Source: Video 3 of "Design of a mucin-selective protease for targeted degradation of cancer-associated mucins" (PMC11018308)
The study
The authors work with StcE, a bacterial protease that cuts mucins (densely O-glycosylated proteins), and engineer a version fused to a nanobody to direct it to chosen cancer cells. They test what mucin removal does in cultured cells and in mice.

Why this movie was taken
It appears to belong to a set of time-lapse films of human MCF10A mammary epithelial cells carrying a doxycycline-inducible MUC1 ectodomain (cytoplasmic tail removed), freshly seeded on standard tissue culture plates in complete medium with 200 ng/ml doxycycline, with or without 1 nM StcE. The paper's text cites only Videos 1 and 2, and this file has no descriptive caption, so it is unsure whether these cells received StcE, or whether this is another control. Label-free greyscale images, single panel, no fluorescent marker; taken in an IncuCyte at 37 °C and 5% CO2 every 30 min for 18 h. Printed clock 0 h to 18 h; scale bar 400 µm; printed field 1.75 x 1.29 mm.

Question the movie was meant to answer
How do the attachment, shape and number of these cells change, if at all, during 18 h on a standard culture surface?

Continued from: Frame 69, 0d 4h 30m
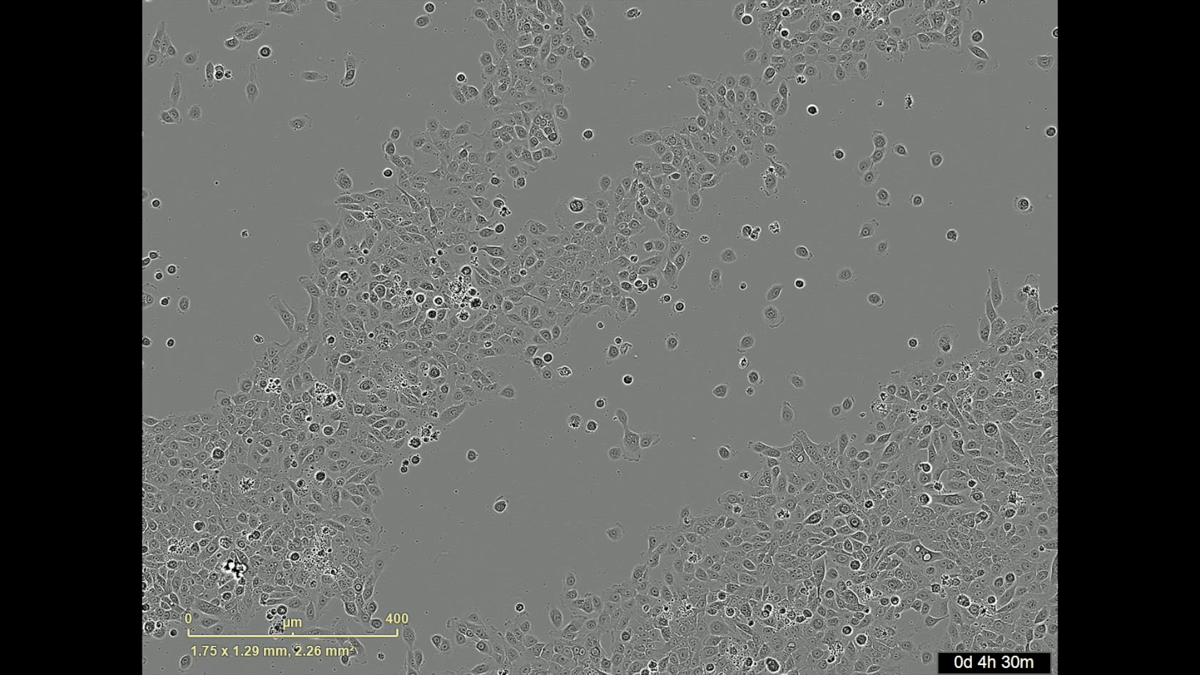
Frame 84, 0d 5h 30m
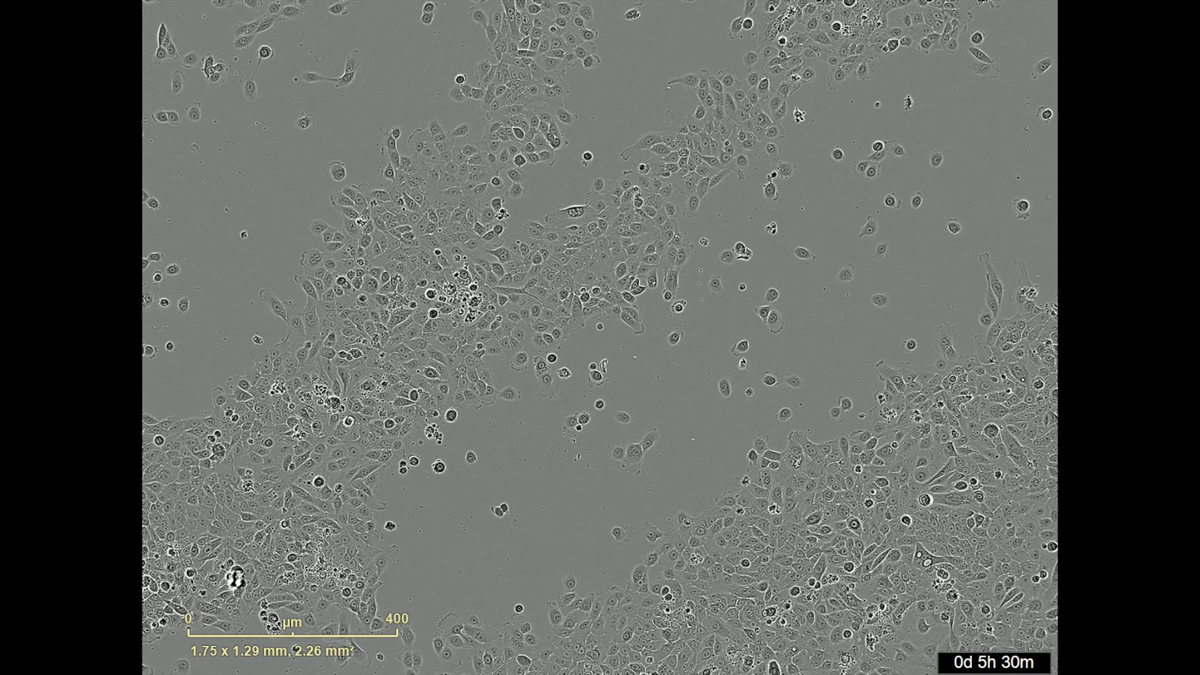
Spreading has given way to remodelling, as attached cells keep extending and withdrawing protrusions within largely stable sheets. At the lower left raft's free edge, one cell still holds out the thin lamella it had at 3 h, probably driven by branched actin. The paired cells at the large lower sheet's edge reach farther outward, while a neighbouring pointed front along that margin has retracted into compact cells. In the open area's chain, one small end cell has let go, while the broad cell keeps its wide lamella and two neighbours. Long, thin processes now bridge some isolated cells, either new contacts or trailing tails. Late attachment also completes: the large round cell with bright inclusions at the central raft's margin flattened by 5 h and has joined the sheet's edge.

A round cell beside the upper right sheet at 5 h has been replaced by a nearby granular cluster, fitting apoptotic fragmentation, though drift could swap them. The former slim spindle became fully round and dark by 5 h and has now given way to a close doublet: probably division, though a second loose round cell, seen nearby only at 5 h, leaves chance pairing possible. Normal adhesion continues without revealing whether StcE is present.

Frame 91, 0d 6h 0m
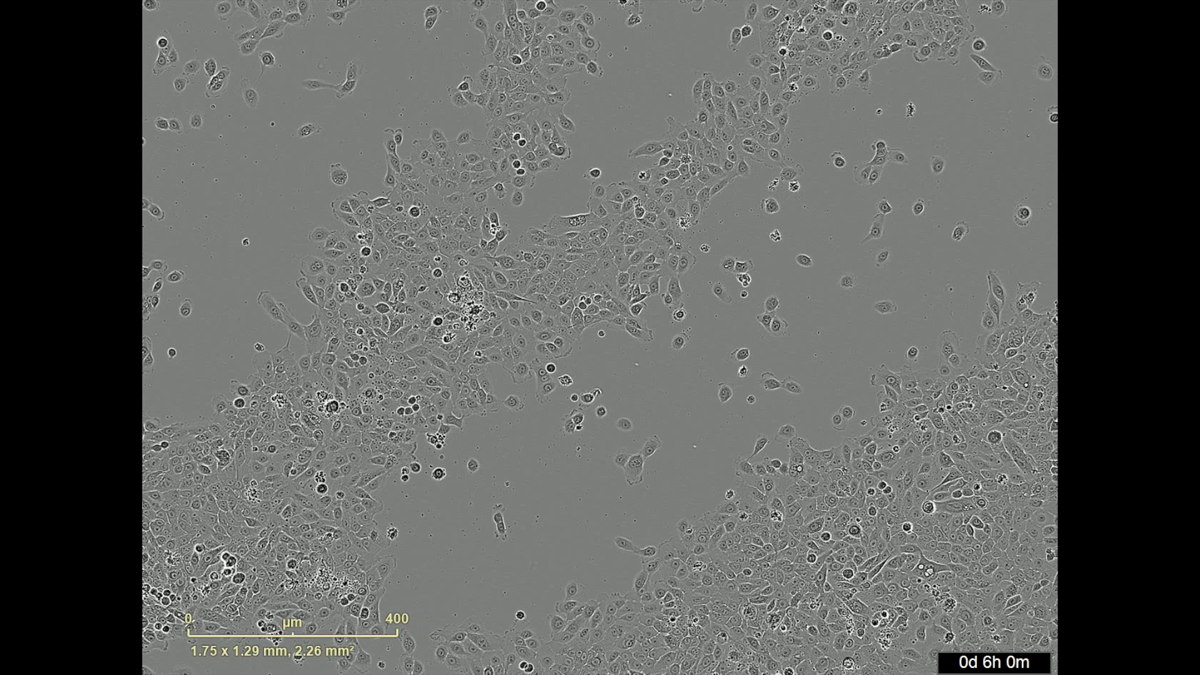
Attached cells keep testing and releasing contacts while their sheets stay in place. Some protrusions were short-lived: the upper arm has withdrawn its long pointed front, the tall projection at the large lower sheet's edge has shortened, and the thin process linking two isolated cells at 5 h 30 min is gone. This fits failing adhesions with actomyosin retraction, and argues that the link was not a lasting junction. Elsewhere contact is gained: the left raft's outlying elongated cell has lost its curved tail and lies closely alongside a neighbour, while two cells near the lower sheet have become linked.

The isolated doublet has lengthened into a longer, flatter pair, as daughters would when re-spreading, so division is somewhat more plausible though unproven. Death continues: a round cell beside the left raft has become a granular, blebbed cluster where it sat, favouring fragmentation over drift. The bright heap in the lower left raft has loosened into separate round cells. StcE status is still undetermined.

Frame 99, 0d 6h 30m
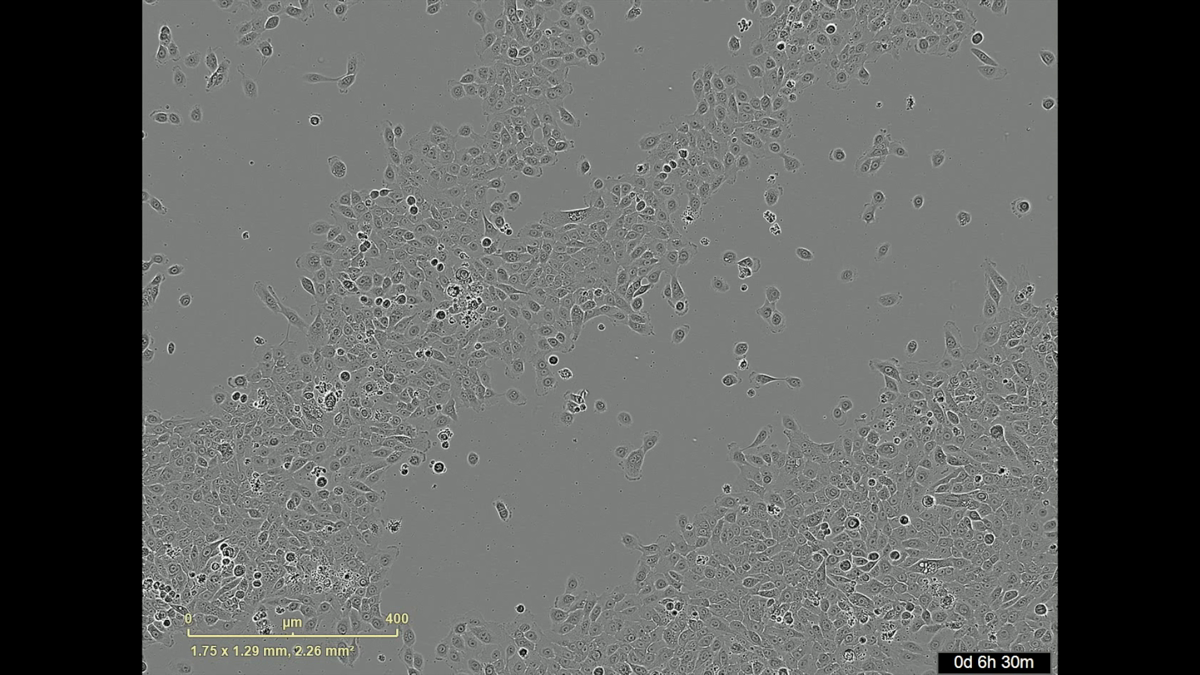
The attached cells keep exploring while the sheets hold, and adhesion, retraction and death run side by side. Along the large lower sheet, edge cells have opened a broader, thin front over bare plastic, and the left raft's right margin also reaches farther out, probably through branched actin. Yet the linked pair projecting from the lower sheet's edge has drawn back toward it. In the open area, two touching cells have moved apart and remain joined by a thin strand. They were separate cells about 60 µm apart at 5 h and met only afterwards, so the strand is probably an adhesive tether drawn out by migration rather than a division bridge.

Several bright round cells in the upper arm have been replaced by flat ones, so late spreading probably continues. Other round cells remain or have newly appeared in the left raft, possibly mitotic, detaching or perched on neighbours. Near the upper right sheet, one round cell has given way to a granular cluster, and an isolated oval cell has become blebbed, consistent with continued apoptosis. None of this identifies StcE treatment.

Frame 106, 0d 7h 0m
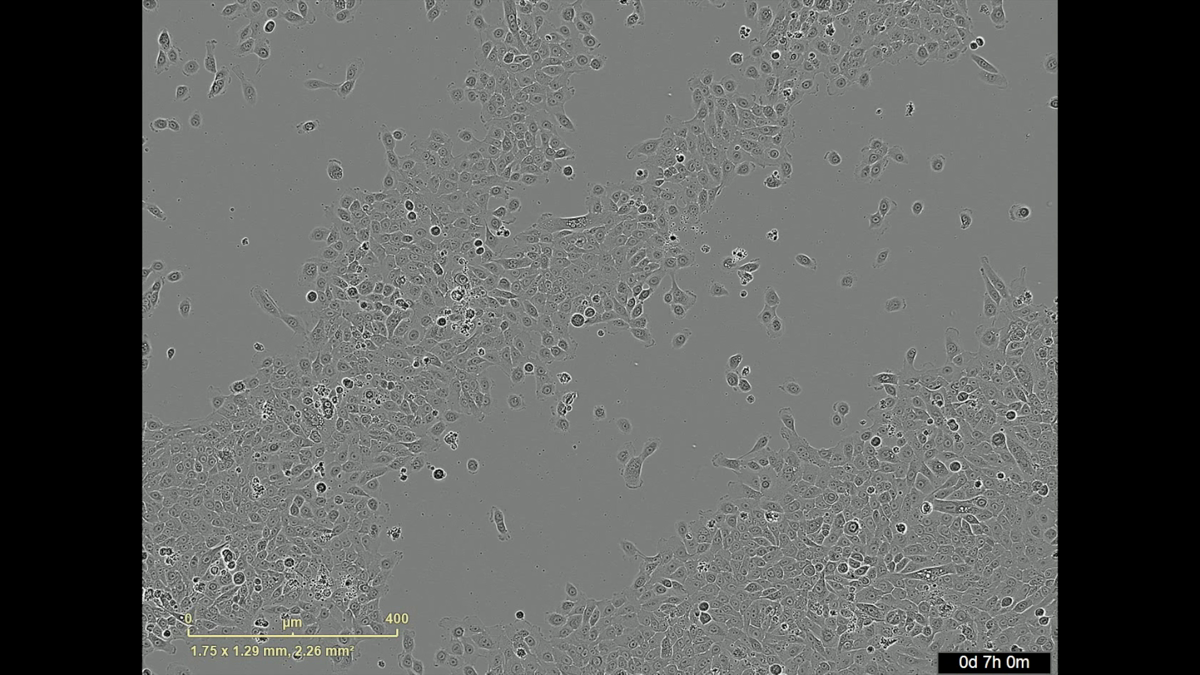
The sheets remain firmly attached, but individual cells keep switching between gripping and letting go. At the left raft's upper margin, a spindle-shaped cell has become bright and round in place, and a large round cell now sits at the margin of the central raft. Both could be rounding for mitosis, when cells partly dismantle adhesions and stiffen their actin cortex, or simply retracting. Beside the upper right sheet, a round cell has given way to two small, touching ones, a good candidate for division, though no chromosomes can be seen and fragmentation is possible.

Some thin links again proved temporary. The strand between the separating pair is gone, and one of its cells has drawn back to a nearby clump and become rounder, fitting recoil after a tether broke. The left raft's outlying cell has also lost its forked tail. Another thin process, between isolated cells outside the upper arm, has lasted since 5 h, so not all links fail. Meanwhile, edge cells of the large lower sheet reach farther over bare plastic, and an isolated round cell has begun spreading late. Granular clusters persist, so death continues alongside this adhesion.

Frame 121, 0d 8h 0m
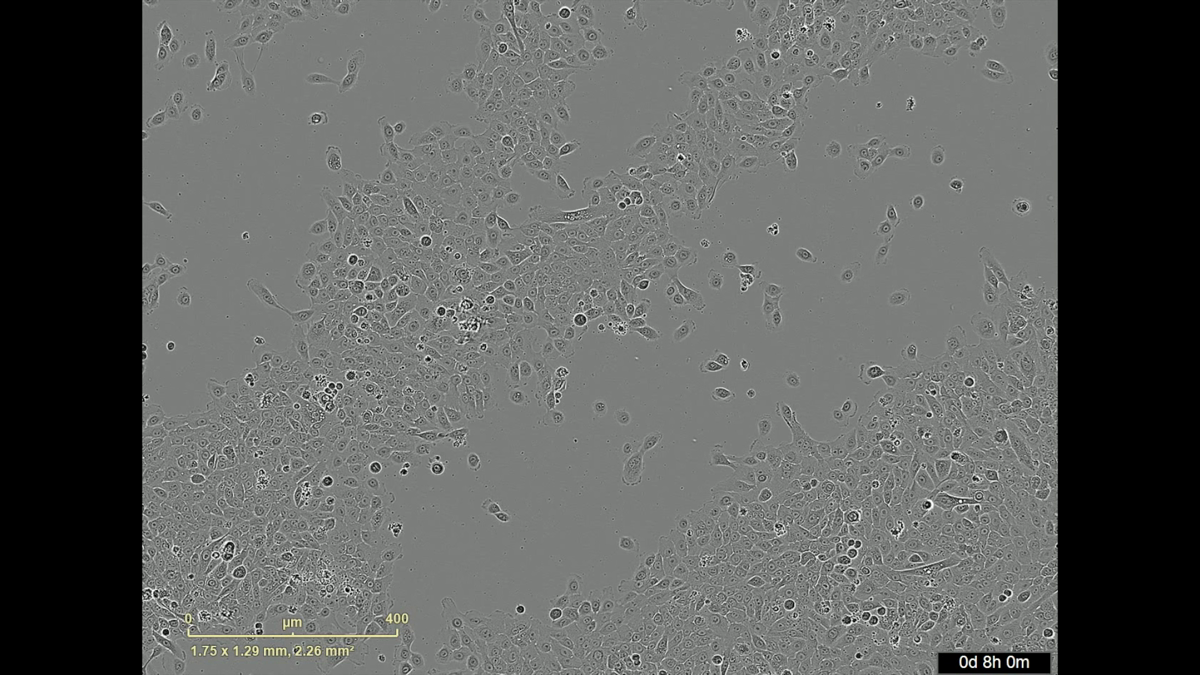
The sheets stay anchored while their margin cells extend and withdraw within half an hour, so adhesion is firm collectively but still labile in single cells. In the open area below the left raft, the isolated pair, probably daughters of one cell, drew out into a thin spindle with a long process by 7 h 30 min, then shortened into a close doublet by 8 h, as expected if actomyosin recoils when weak end adhesions fail. Nearby, a clump of rounded cells has partly dispersed into separate spindles, so late spreading continues. The left raft's outlying elongated cell now reaches the sheet through a narrow process.

Death also continues: within the left raft, rounded cells gave way to a granular cluster by 7 h 30 min, consistent with apoptotic fragmentation on site. At that raft's margin, a spindle now touches a granular cluster, possibly to clear it, though contact could be chance. The large round cell at the central raft's margin remains round and undivided after an hour, which could be a slow mitosis or a cell that has let go.

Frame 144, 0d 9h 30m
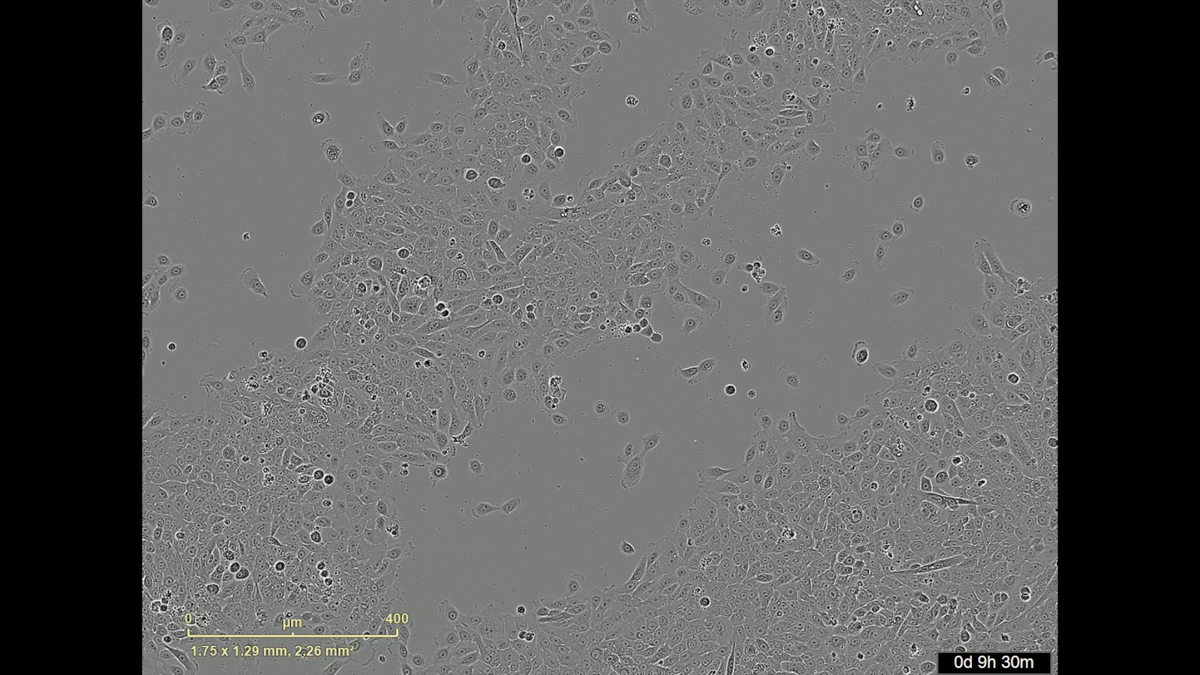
The epithelial sheets now hold together while dead material leaves them. In the left raft, the large granular heap drew into a bright, compact clump by 8 h 30 min, had shrunk and moved by 9 h, and is absent at 9 h 30 min, with flat cells continuous where it lay. That fits apoptotic remains resting on or extruded from the sheet and then released, since firmly held cells would not move so freely. Neighbours may have engulfed some.

Between the rafts, the close doublet respread in opposite directions, leaving two tapered cells joined by a thin strand. Two equal cells parting with a bridge between them fit daughters of one division still joined late in abscission. At the central raft's margin, the long-lived round cell turned ragged by 8 h 30 min, two touching round cells stood there at 9 h and flat cells at 9 h 30 min, possibly a slow division. The left raft's outlying cell has lost its link and withdrawn its process.

Other cells still release: a tailed cell has let go of the lower sheet's edge and rounded up, though it keeps a crescent of lamella. In the left raft, a long-persisting round cell is now paired with another, possibly by division, though another round cell sat nearby at 9 h. StcE status remains undetermined.

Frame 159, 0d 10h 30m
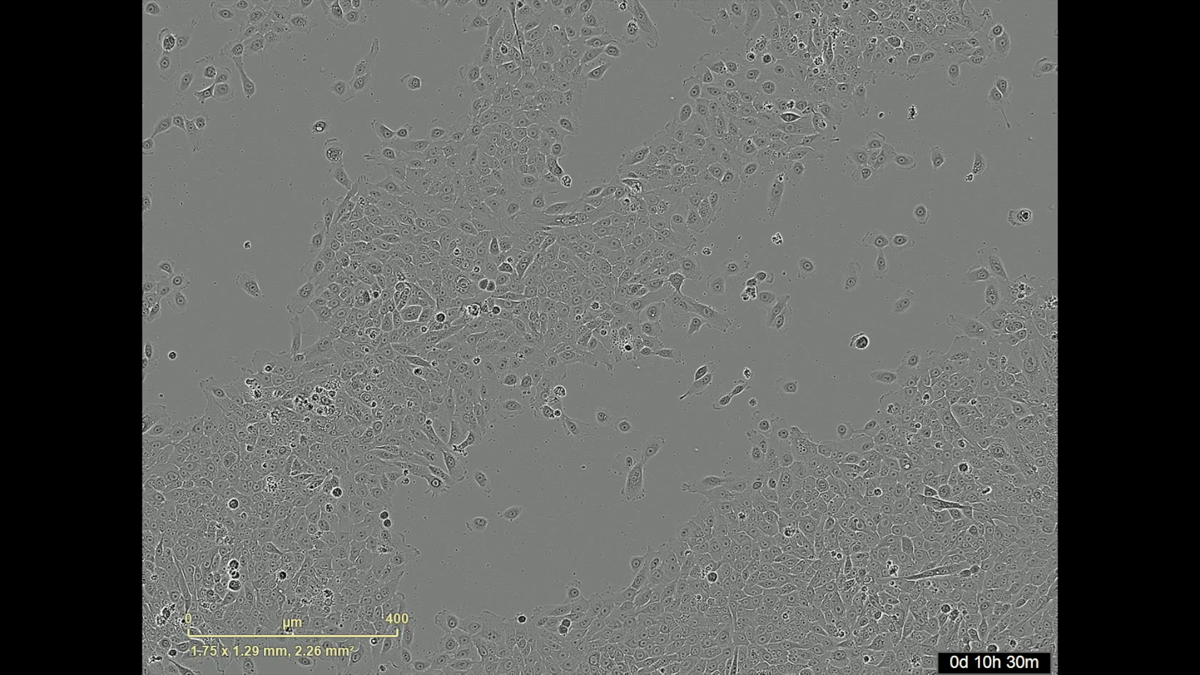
The attached population now appears to be dividing as well as holding on. In the open area beside the large lower sheet, a lone bright round cell became a close doublet by 10 h and then two tapered cells re-spreading end to end by 10 h 30 min. At the left raft's free margin, a round cell stood out by 10 h and was replaced by two small touching ones. Rounding, splitting and respreading fit mitosis followed by daughters rebuilding their adhesions, and these are the strongest candidates so far, though chromosomes cannot be seen.

Losses continue: several round cells in the upper arm are gone, with a granular cluster now at its edge, fitting flattening, release or apoptosis. The left raft's recent round pair is down to one bright cell, which neither confirms nor excludes division there. The two cells strung together between the rafts have lost their strand and now sit as separate spread cells, as daughters would after abscission. StcE status stays undetermined.

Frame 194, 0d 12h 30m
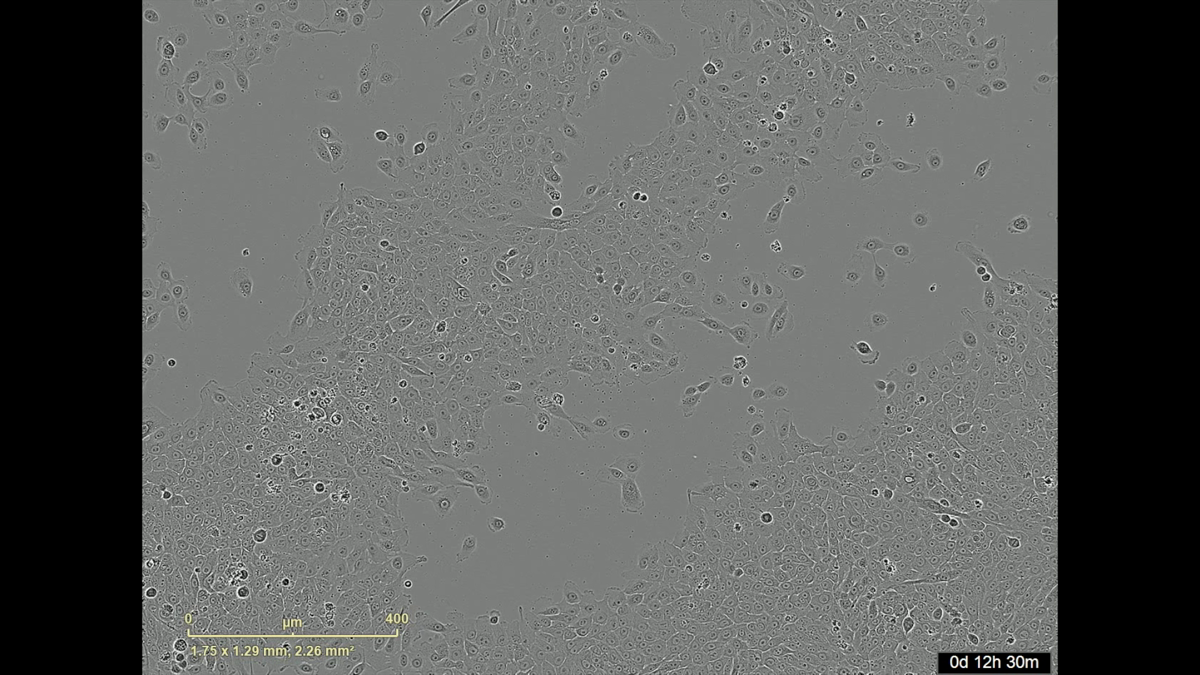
The sheets are now growing from within while their cells settle into a tighter cobblestone. Across the left and central rafts, rounded cells appeared among flat neighbours by 11 h to 11 h 30 min, and many had disappeared from those sites by 12 h 30 min. In the left raft, one round cell had become a close doublet at 11 h and flat cells half an hour later, and new doublets stand in the central rafts. Brief rounding, pairing and reflattening fits mitosis, in which adhesions are partly released and then rebuilt. Not every pair divides successfully or is mitotic: a neighbouring doublet at 11 h had turned into ragged granular pieces by 11 h 30 min. The pair noted at the left raft's free margin has gone, leaving flat cells, which supports division, though loss by detachment remains possible.

Long spindles in several sheets have given way to polygons, probably as cadherin junctions share tension. Spindle-shaped cells at the left raft's margin reach farther over bare plastic, and the lower sheet's edge looks fuller, so crawling and crowding probably both help. Granular heaps persist but have loosened, consistent with continuing cell death. StcE status remains undetermined.

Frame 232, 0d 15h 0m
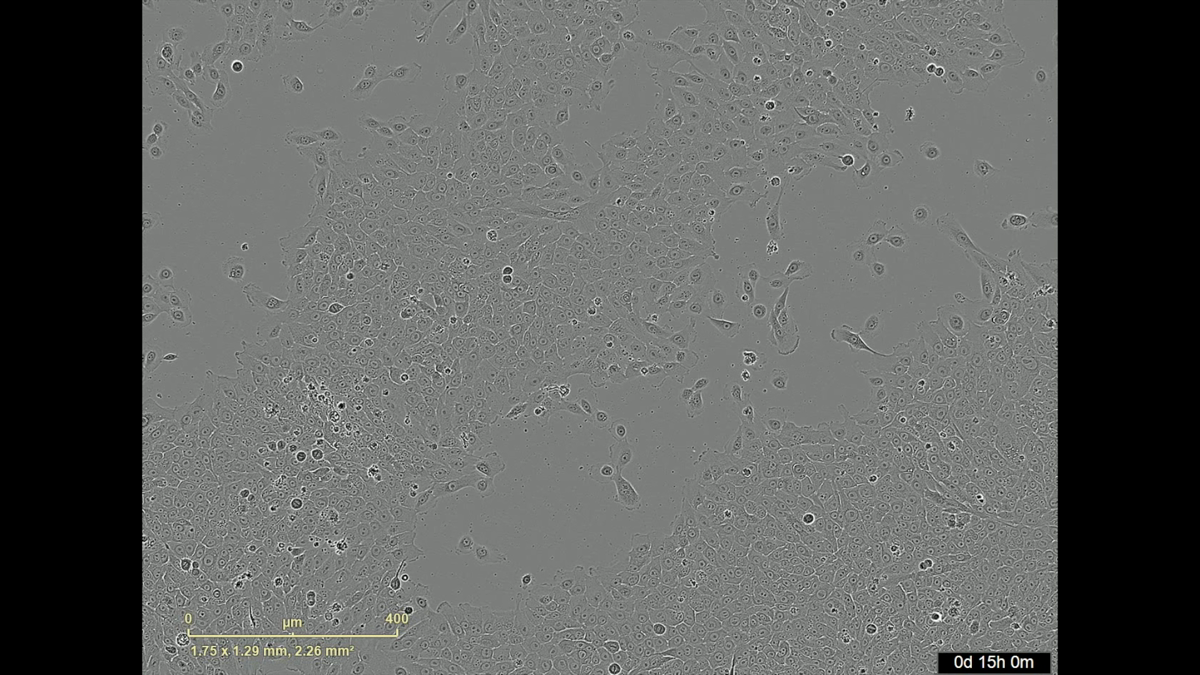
The sheets are closing in on one another as their cells divide and spread into bare plastic. The notch between the upper arm and upper right sheet has filled from its inner end, and the lower sheet now shows broader, thin margins on the side facing the left raft. Lamellipodial crawling is probably advancing these margins while division adds cells. In the central raft, one round cell at 14h 30m had become a close doublet by 15h. In the left raft, two flat neighbours had rounded up by 13h 30m, one with a straight bar across its middle that is probably its aligned chromosomes at metaphase; by 14h smaller, reflattening cells had taken their place, and by 14h 30m they were flat. The bar makes mitosis the best reading of these sequences.

In the open area, a ragged cell switched twice between round and spindle, with a lamella on its leading side, before crawling away from the lower sheet's edge and drawing out a thin tail. Adhesion in single cells is still reversible, so I would not read its rounding as death. The left raft's lower granular heap has shrunk and dispersed, consistent with release or engulfment of dead cells, while its upper heap persists. StcE status remains undetermined.

